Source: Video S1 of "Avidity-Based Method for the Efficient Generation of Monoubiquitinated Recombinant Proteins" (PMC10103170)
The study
The authors make monoubiquitinated recombinant human proteins with purified enzymes, and test how the modification affects phase separation and aggregation. One target is the Parkinson's protein α-synuclein, monoubiquitinated by the E3 ligase NEDD4L at various lysines.

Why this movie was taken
To follow condensates of the two forms of α-synuclein over time, alongside FRAP measurements on fresh and aged condensates. No cells are present: this is purified protein with the crowding agent PEG-8000 (10% w/v in the related still images; presumably the same here). Two panels side by side, A (left) and B (right). From the order in the video's title, A should be unmodified and B monoubiquitinated α-synuclein, but the frames carry only the letters. Green is fluorescence; the round bodies are protein condensates (droplets). The main text does not name the fluorescent label. The printed clock runs from 0 to 141 min over 142 frames, about 1 min per frame. Scale bar 10 µm.

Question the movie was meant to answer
How do condensates of each form behave over about two hours, and do the two forms differ?

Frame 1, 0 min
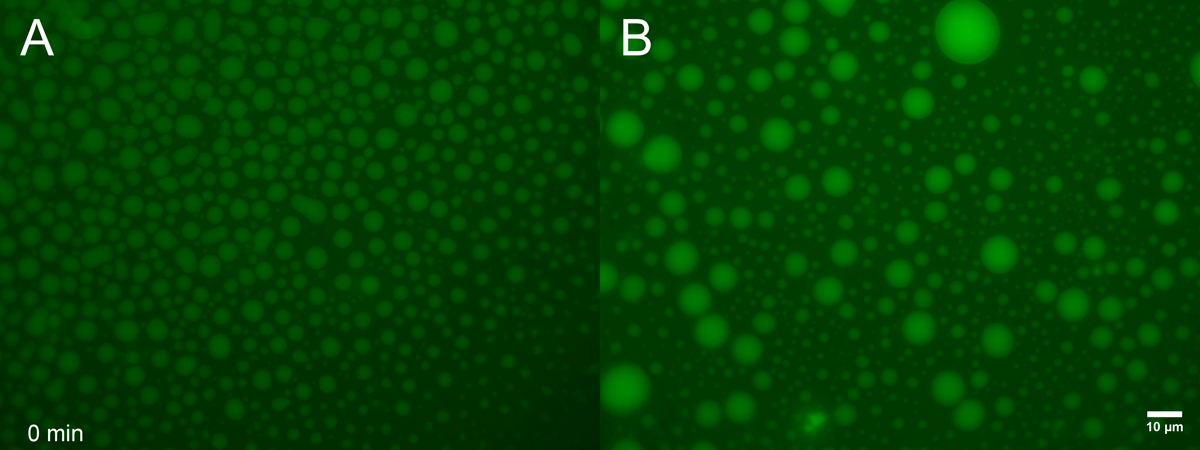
Α-Synuclein is a small, intrinsically disordered protein, and here PEG crowds it until weak contacts between chains separate the solution into a protein-rich phase and a dilute one. In other work such condensates start liquid, grow by fusing or by exchanging molecules through the dilute phase, and can convert to amyloid as the aggregation-prone central region forms β-sheet contacts. That can take days, but in one 10% PEG assay an amyloid dye signal in the condensates levelled off within about 18 min (PMC9992821). Monoubiquitination adds a folded, soluble domain of about 8.5 kDa to a lysine, which could change those contacts, the droplet surface or the path to aggregation. The movie asks whether that alters how the condensates evolve.

Both samples have already phase separated at clock zero, so nucleation was missed. The round outlines indicate that surface tension shaped fluid droplets. The presumed unmodified protein (A) forms a crowded population of fairly similar droplets, up to roughly 7 µm, with a few elongated bodies that may be fusing pairs. The presumed ubiquitinated protein (B) has a much broader range, from tiny droplets to one about 17 µm across, suggesting more coarsening before filming, although mixing or settling time could differ. One irregular bright clump in B may be an aggregate. Larger droplets probably look brighter partly because they are thicker, so brightness does not establish protein concentration.

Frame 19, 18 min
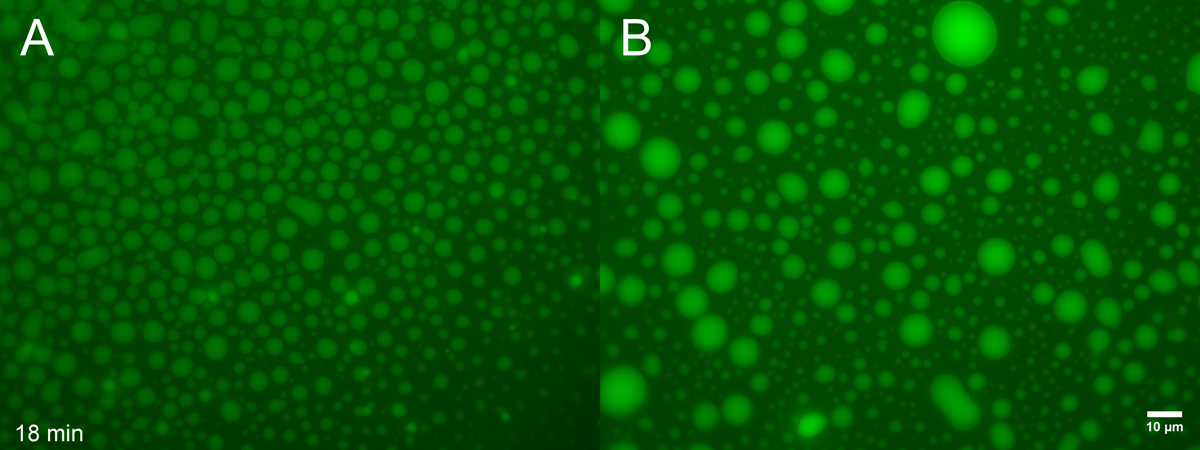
The presumed ubiquitinated condensates (B) are still liquid enough to coalesce, but they relax slowly. Near the right side, two neighbouring droplets merge between 9 and 12 min, and another pair lower down merges by 15 min. Both products remain elongated at 18 min, and a body that was teardrop-shaped at 3 min has only partly rounded. Surface tension is probably working against high viscosity, although adhesion to the glass could also pin the edges. Some growth comes from outside the layer: faint blurs precede sharp new droplets, as expected if condensates settle from solution.

In A, most droplets keep their positions and sizes despite crowding, and the elongated body has not rounded, which weakens the idea of an actively fusing pair. Small bright spots appear there, possibly aggregates or settling material. The clump in B has become compact and smoother, making a rigid aggregate less likely. Both droplets and background brighten, so this does not show protein enrichment.

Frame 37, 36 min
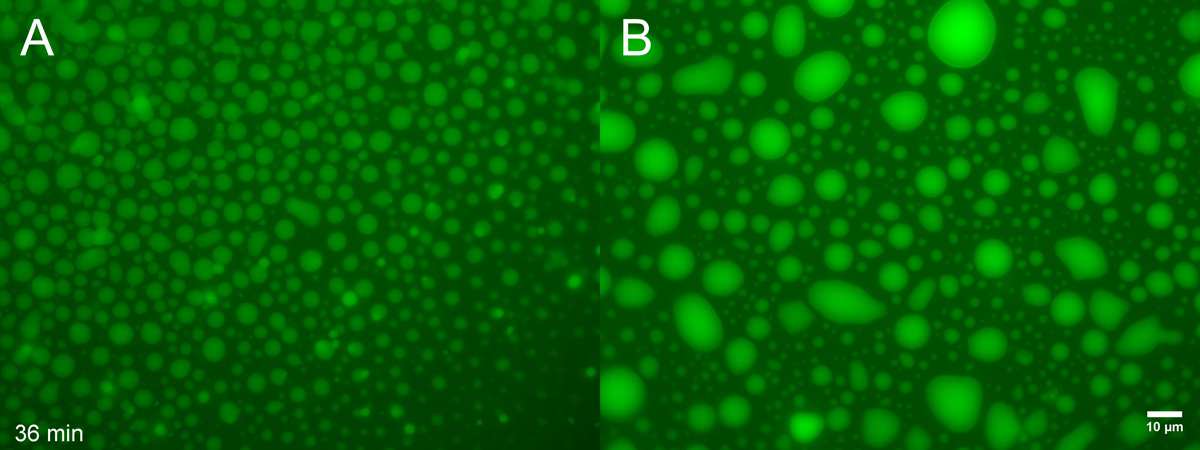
The presumed ubiquitinated condensates (B) now coarsen mainly by coalescence, and new arrivals may help trigger it. Two touching droplets at left merge by 24 min. Near the top, small bright droplets appear among neighbours at 24 min, and by 25 min a large oval body has replaced that group. At upper right, a bright droplet appears over another at 33 min, and a teardrop stands there by 36 min. Droplets settling from above probably bridge or feed those below.

Relaxation is slow: the left-hand product goes from about 17 by 10 µm to 15 by 10.5 µm by 36 min, 12 min after merging. That fits a viscous liquid, perhaps slowed further by glass adhesion. Many tiny droplets persist beside big ones and isolated ones do not shrink, so Ostwald ripening, growth by exchange through the dilute phase, seems minor.

In A, most droplets hold position and size, and the elongated body persists. Bright droplets arrive here too: near the lower centre one about 3 µm across docks beside a larger droplet by 24 min and a second by 30 min, yet both remain distinct lobes at 36 min, and two nearby droplets gain a dim neck. Contact in A therefore need not lead to quick fusion. Differences in droplet supply or surface wetting could still contribute alongside ubiquitin.

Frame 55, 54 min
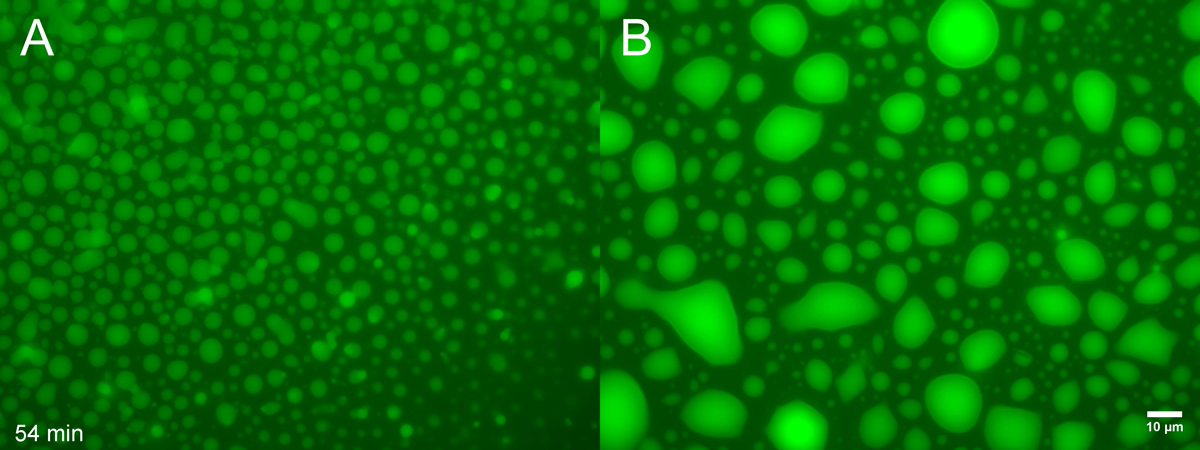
The presumed ubiquitinated condensates (B) are still liquid and still coarsening by coalescence, now in chains. The large oval at left absorbs the droplet above it by 49 min. By 53 min it has also engulfed neighbours below and to its left, leaving a body about 35 µm long with a tail reaching the left neighbour's former place. A bright spot sits at the lower gap at 51 min, and another beside the central oval at 51 to 52 min, just before it joins its angular neighbour, supporting the idea that arriving droplets bridge those already settled.

Relaxation has two phases. A teardrop formed by 42 min retracts most of its tail by 45 min, then stays blunt-cornered through 54 min. Because angular outlines persist while tails flow, I would now give adhesion to the glass more weight than high viscosity alone.

A now fuses as well, in a few places. A bright arriving droplet seen at 41 min has merged with a settled one by 43 min; another sits between two small droplets at 49 min and all three form one curved body by 50 min. The necked pair near the lower centre becomes a single elongated body by 51 min. A's droplets are therefore not rigid, and arrivals can set off fusion there too. Most neighbours still stay separate, and the products keep their curved or elongated shapes through 54 min.

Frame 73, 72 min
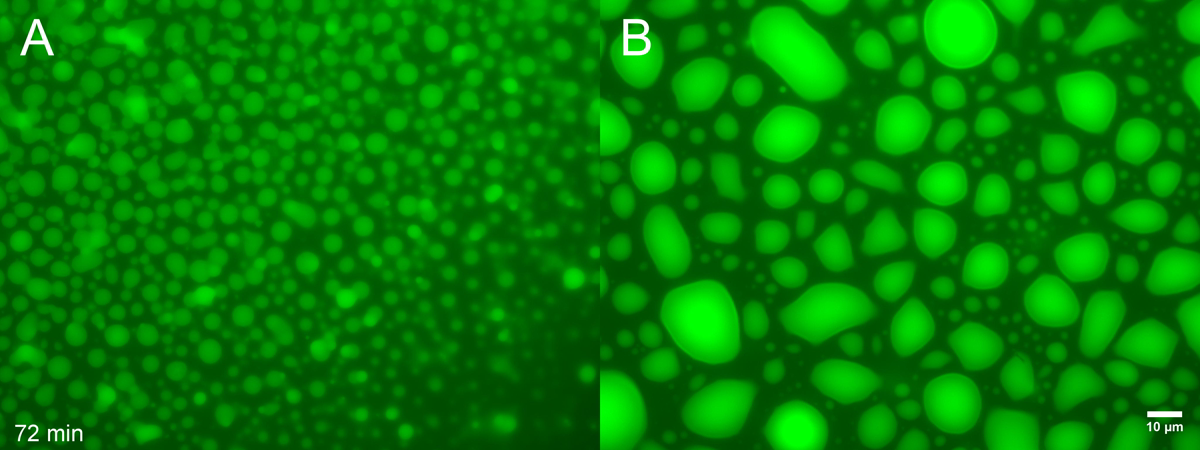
The presumed ubiquitinated condensates (B) remain liquid after more than an hour, and bridged droplets still flow together. The two big droplets near the top are separate at 66 min, joined by a neck at 69 min and a smooth capsule about 31 µm long by 72 min. The tailed body at left withdraws its tail by 60 min, while the pair above it fuses.

Smaller bodies hold odd shapes longer: a pair about 11 by 8 µm, merged by 57 min, is hardly rounder at 72 min. If viscosity alone set the pace, smaller bodies should relax faster, so this supports pinning at the glass, which should weigh more on thin, small droplets. Supply also continues: bright spots beside small droplets near the centre at 69 min give way to an elongated body by 72 min.

In A, most droplets and the elongated body stay put, but arrivals keep linking neighbours. At upper left a bright droplet lands among three separate droplets at 61 min, and they form one lobed cluster that has not rounded by 72 min; another forms a bridge between two bodies at left by 58 min. The lobes may have fused and been pinned, or partly overlap in depth. Brighter, blurred material also accumulates and softens the focus, which could hide small changes.

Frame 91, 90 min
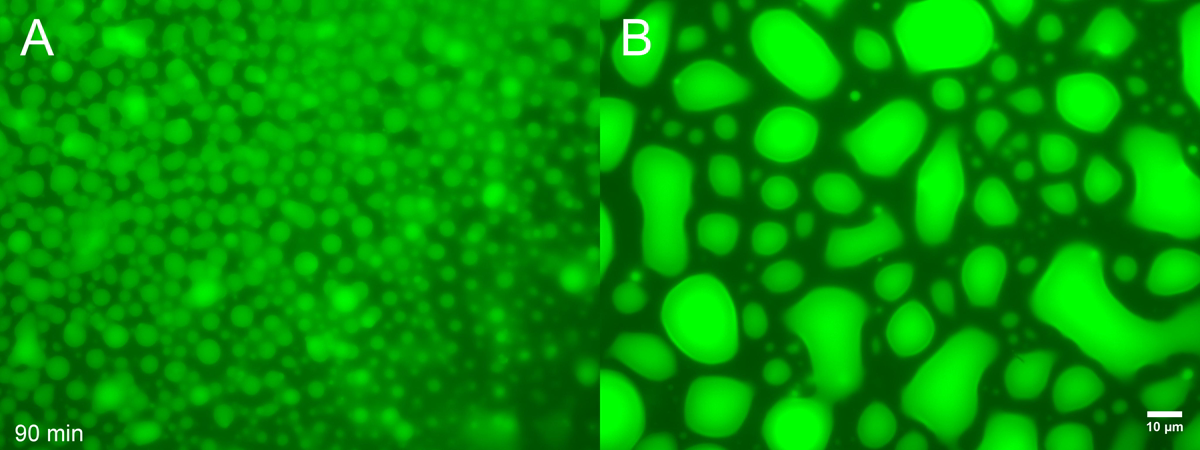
The presumed ubiquitinated condensates (B) are still fluid, and coalescence now cascades into bodies tens of micrometres long. At lower right, one pair has joined by 75 min and another by 77 min; by 80 min both products and a droplet at the field edge form one curved body. Each fusion probably shifts edges into reach of the next neighbour. Settling droplets again look like bridges: a bright spot sits on the upper pair at 75 min, just before it merges, and others lie in the gaps farther up at 81 min, before a large multi-droplet body appears by 84 min.

Flow is uneven. The bent product of 75 min compacts by 77 min, yet the later curved body and an hourglass below centre change little from 81 to 90 min. Pinning fits, but larger size or gradual stiffening could also slow relaxation.

A begins its largest change. From about 80 min the gaps between droplets at upper right brighten faster than the droplets themselves, while droplets keep their places and a few gaps stay dark with clear edges. Uniform haze or focus drift would have veiled those pockets too, so protein-rich material is probably spreading between or over the settled droplets. At left the gaps are still mostly dark. Glow from material above the layer also rises, so the two are not fully separable.

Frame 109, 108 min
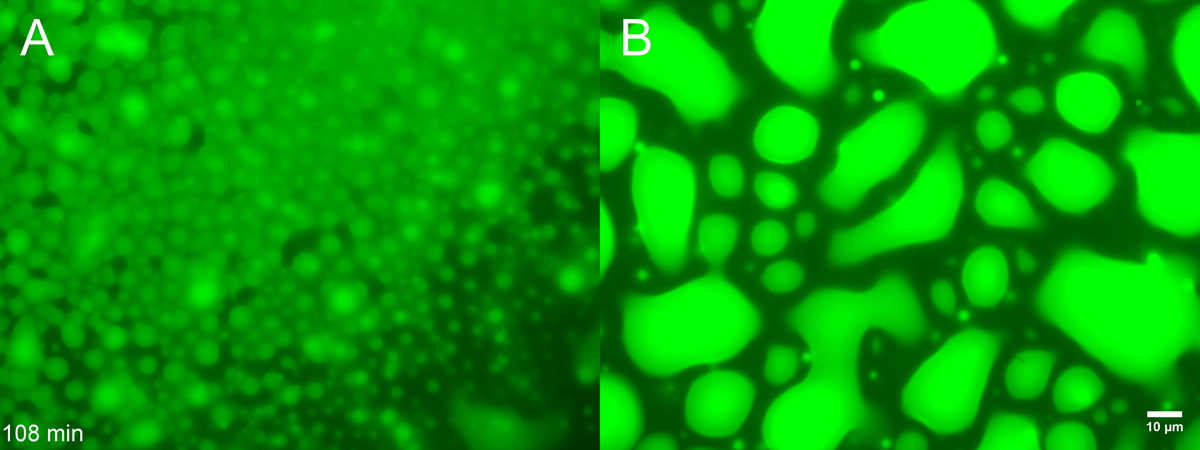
The presumed ubiquitinated condensates (B) still flow readily at this age, which weakens the idea that general stiffening slowed the curved body at lower right. A bright spot sits in the gap to its right-hand neighbour at 97 min, the two are joined by 99 min, and protein fills most of the inlet between them by 102 min. Just above, three droplets have merged into a lobed body by 93 min that becomes a smooth oval by about 102 min.

Yet below centre, the hourglass has joined neighbours below and to its right by 94 min, and this branched product barely changes through 108 min. Condensates of the same age thus relax at very different rates, so local glass pinning, probably stronger where the body is thin, explains this better than ageing alone.

In A, the gaps between droplets keep filling, sweeping from upper right through the centre toward the left, until upper-right gaps reach about 90% of droplet brightness. The droplets stay in place as faint discs, and the small dark pockets are gaps not yet filled. This looks like a protein-rich film enclosing the settled droplets. At the lower right, droplets and gaps dim by similar amounts and the droplets remain, so out-of-focus glow is probably clearing. At the field edge there, two large blurred bodies join at 99 min, so A's material can coalesce at this age too.

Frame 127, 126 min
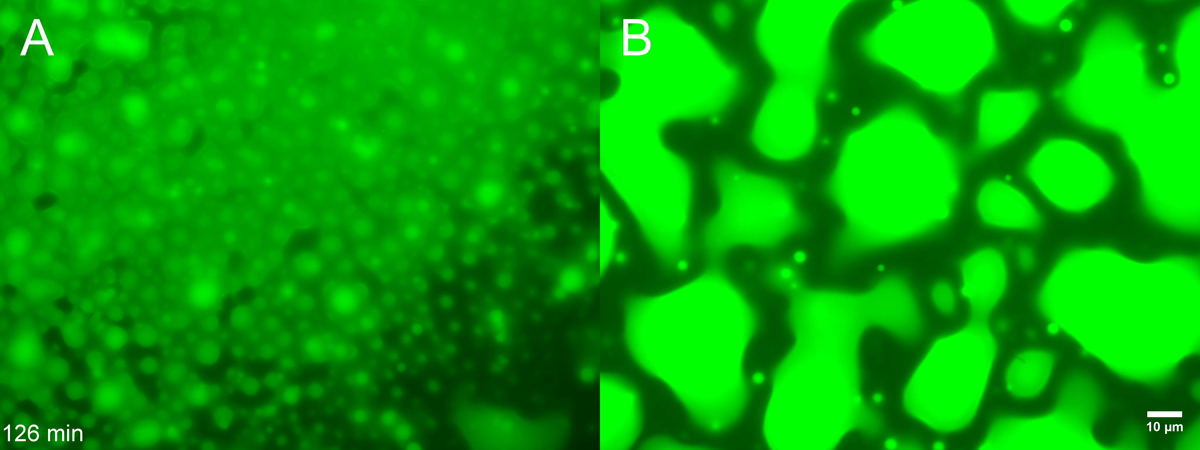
The presumed ubiquitinated condensates (B) remain fluid beyond two hours, and in this interval the population of small droplets collapses into the large bodies. Left of centre, bright droplets sit on or between several small neighbours at 111 to 114 min, and by 117 min most of that cluster is one star-shaped body, linked by a thin neck to the large body below. This again fits arriving droplets acting as bridges.

Contact geometry and thickness probably set the pace. Two long bodies lying side by side near the centre are separate at 117 min but form one broad body about 37 µm long by 120 min, which rounds further while trailing a tail. The dimmer, probably thinner star compacts a little yet stays angular through 126 min, and the branched body below it keeps its arms. Fast and slow relaxation at the same age supports local pinning over general hardening.

In A, the filled region now extends across the left as well, where gaps approach droplet brightness by 126 min. Droplets inside it persist as faint discs, and the remaining dark pocket near the centre keeps a distinct edge, so the layer is not merely out of focus. At the lower right the darkening levels off by about 120 min with most droplets still in their old places, which points to lost glow from above rather than lost droplets.

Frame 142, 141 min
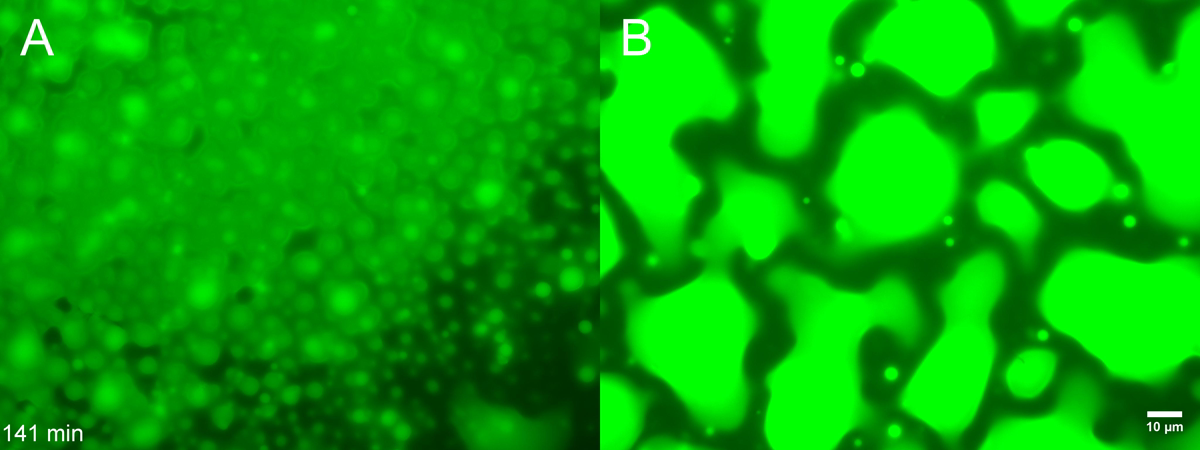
The presumed ubiquitinated condensates (B) stay fluid to the end, although fewer fusions remain visible. Below and right of centre, two lobes joined by a narrow neck at 126 min take in a small neighbour by 128 min. Their neck then widens, and by 141 min they form a smooth club, as expected when surface tension drives flow. The thin neck between the star-shaped body and its large lower neighbour was already present at 126 min; a bright droplet settles on it at 129 to 132 min, is gone at 133 min, and leaves the neck brighter, so arriving protein can also thicken an existing bridge. A brighter lobe spreads onto the star by 141 min. The star and branched body keep their angles, again fitting local pinning.

In A, the nearly continuous layer persists with faint droplet outlines and a few dark pockets, while separate round droplets remain at the lower right, most of them where they were at 84 min. Bright droplets still land and cluster there.

Over 141 min, B coarsens by repeated fusion into large bodies, whereas A shows a few local fusions and then a film-like filling of the gaps. Ubiquitin may underlie this difference, but supply and wetting could contribute. Persisting droplet outlines in A do not prove solidity; FRAP tests molecular mobility more directly.

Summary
PEG crowding drives α-synuclein, an intrinsically disordered protein, into protein-rich droplets through weak contacts between chains. Both samples had phase separated by 0 min, so nucleation was missed.

The presumed ubiquitinated condensates (B) start as round droplets of very mixed size and coarsen mainly by coalescence. Pairs merge from about 9 to 15 min, and by 54 min fusions run in chains. By 81 to 117 min, whole neighbourhoods collapse into bodies tens of micrometres long. Droplets arriving from solution sit in some gaps just before fusion and probably act as bridges there; other pairs merge with no arrival visible at one-minute sampling. Surface tension still smooths bodies at 120 to 141 min, although others of the same age stay angular, probably because their edges are pinned on glass.

The presumed unmodified condensates (A) remain crowded, mostly small and in place through about 72 min, with a few local fusions from about 41 min, several set off by arriving droplets. From about 80 min the gaps between droplets fill with fluorescent material, sweeping from upper right to left, until a nearly continuous layer encloses faint droplet outlines. Separate droplets persist at the lower right.

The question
The movie answers this partly. B clearly stays fluid and coarsens for over two hours: compare 0, 36, 72, 108 and 141 min, plus the merger at 117 to 120 min. A keeps mostly small, separate droplets through 72 min, yet fuses at 41 to 43 and 48 to 51 min, so it is not simply solid; compare 78, 90, 108 and 141 min for the filling. The forms therefore behave differently in these two fields.

Late in A, a film around the droplets, a film above them and stacked droplets are hard to tell apart. Neither B's flow nor A's persistent outlines measure molecular mobility. One field each, different starting droplet sizes and an inferred panel identity prevent attributing the difference to ubiquitin alone. Replicates and the FRAP data must carry that.

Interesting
First, B's condensates cover far more of the field at 141 than at 0 min, rising from roughly a sixth to over half. Fusion of round droplets alone would reduce projected area, so droplets probably settle, spread on the glass, or both; condensates commonly wet and pin on microscope slides (PMC10586374). I am confident of the increase, less of its exact size or cause, since saturation and blur inflate outlines. Confocal stacks could measure total volume and contact angle.

Second, same-age B bodies relax at very different rates: two merge and round from 117 to 126 min while the branched one keeps its arms. Local pinning is likely, but uneven hardening is possible. Passivated glass and FRAP on bodies of both shapes would distinguish them.

Third, A's gaps fill without erasing the droplets: a few dark pockets keep distinct edges while surrounding gaps approach droplet brightness, so focus drift or haze alone is unlikely. A protein-rich film may wet settled droplets that are slow to merge with it, perhaps because they have stiffened. I am unsure of the geometry. Confocal sections and mixing of two differently labelled A populations would tell. Adding free ubiquitin to unmodified α-synuclein would test whether attachment matters.

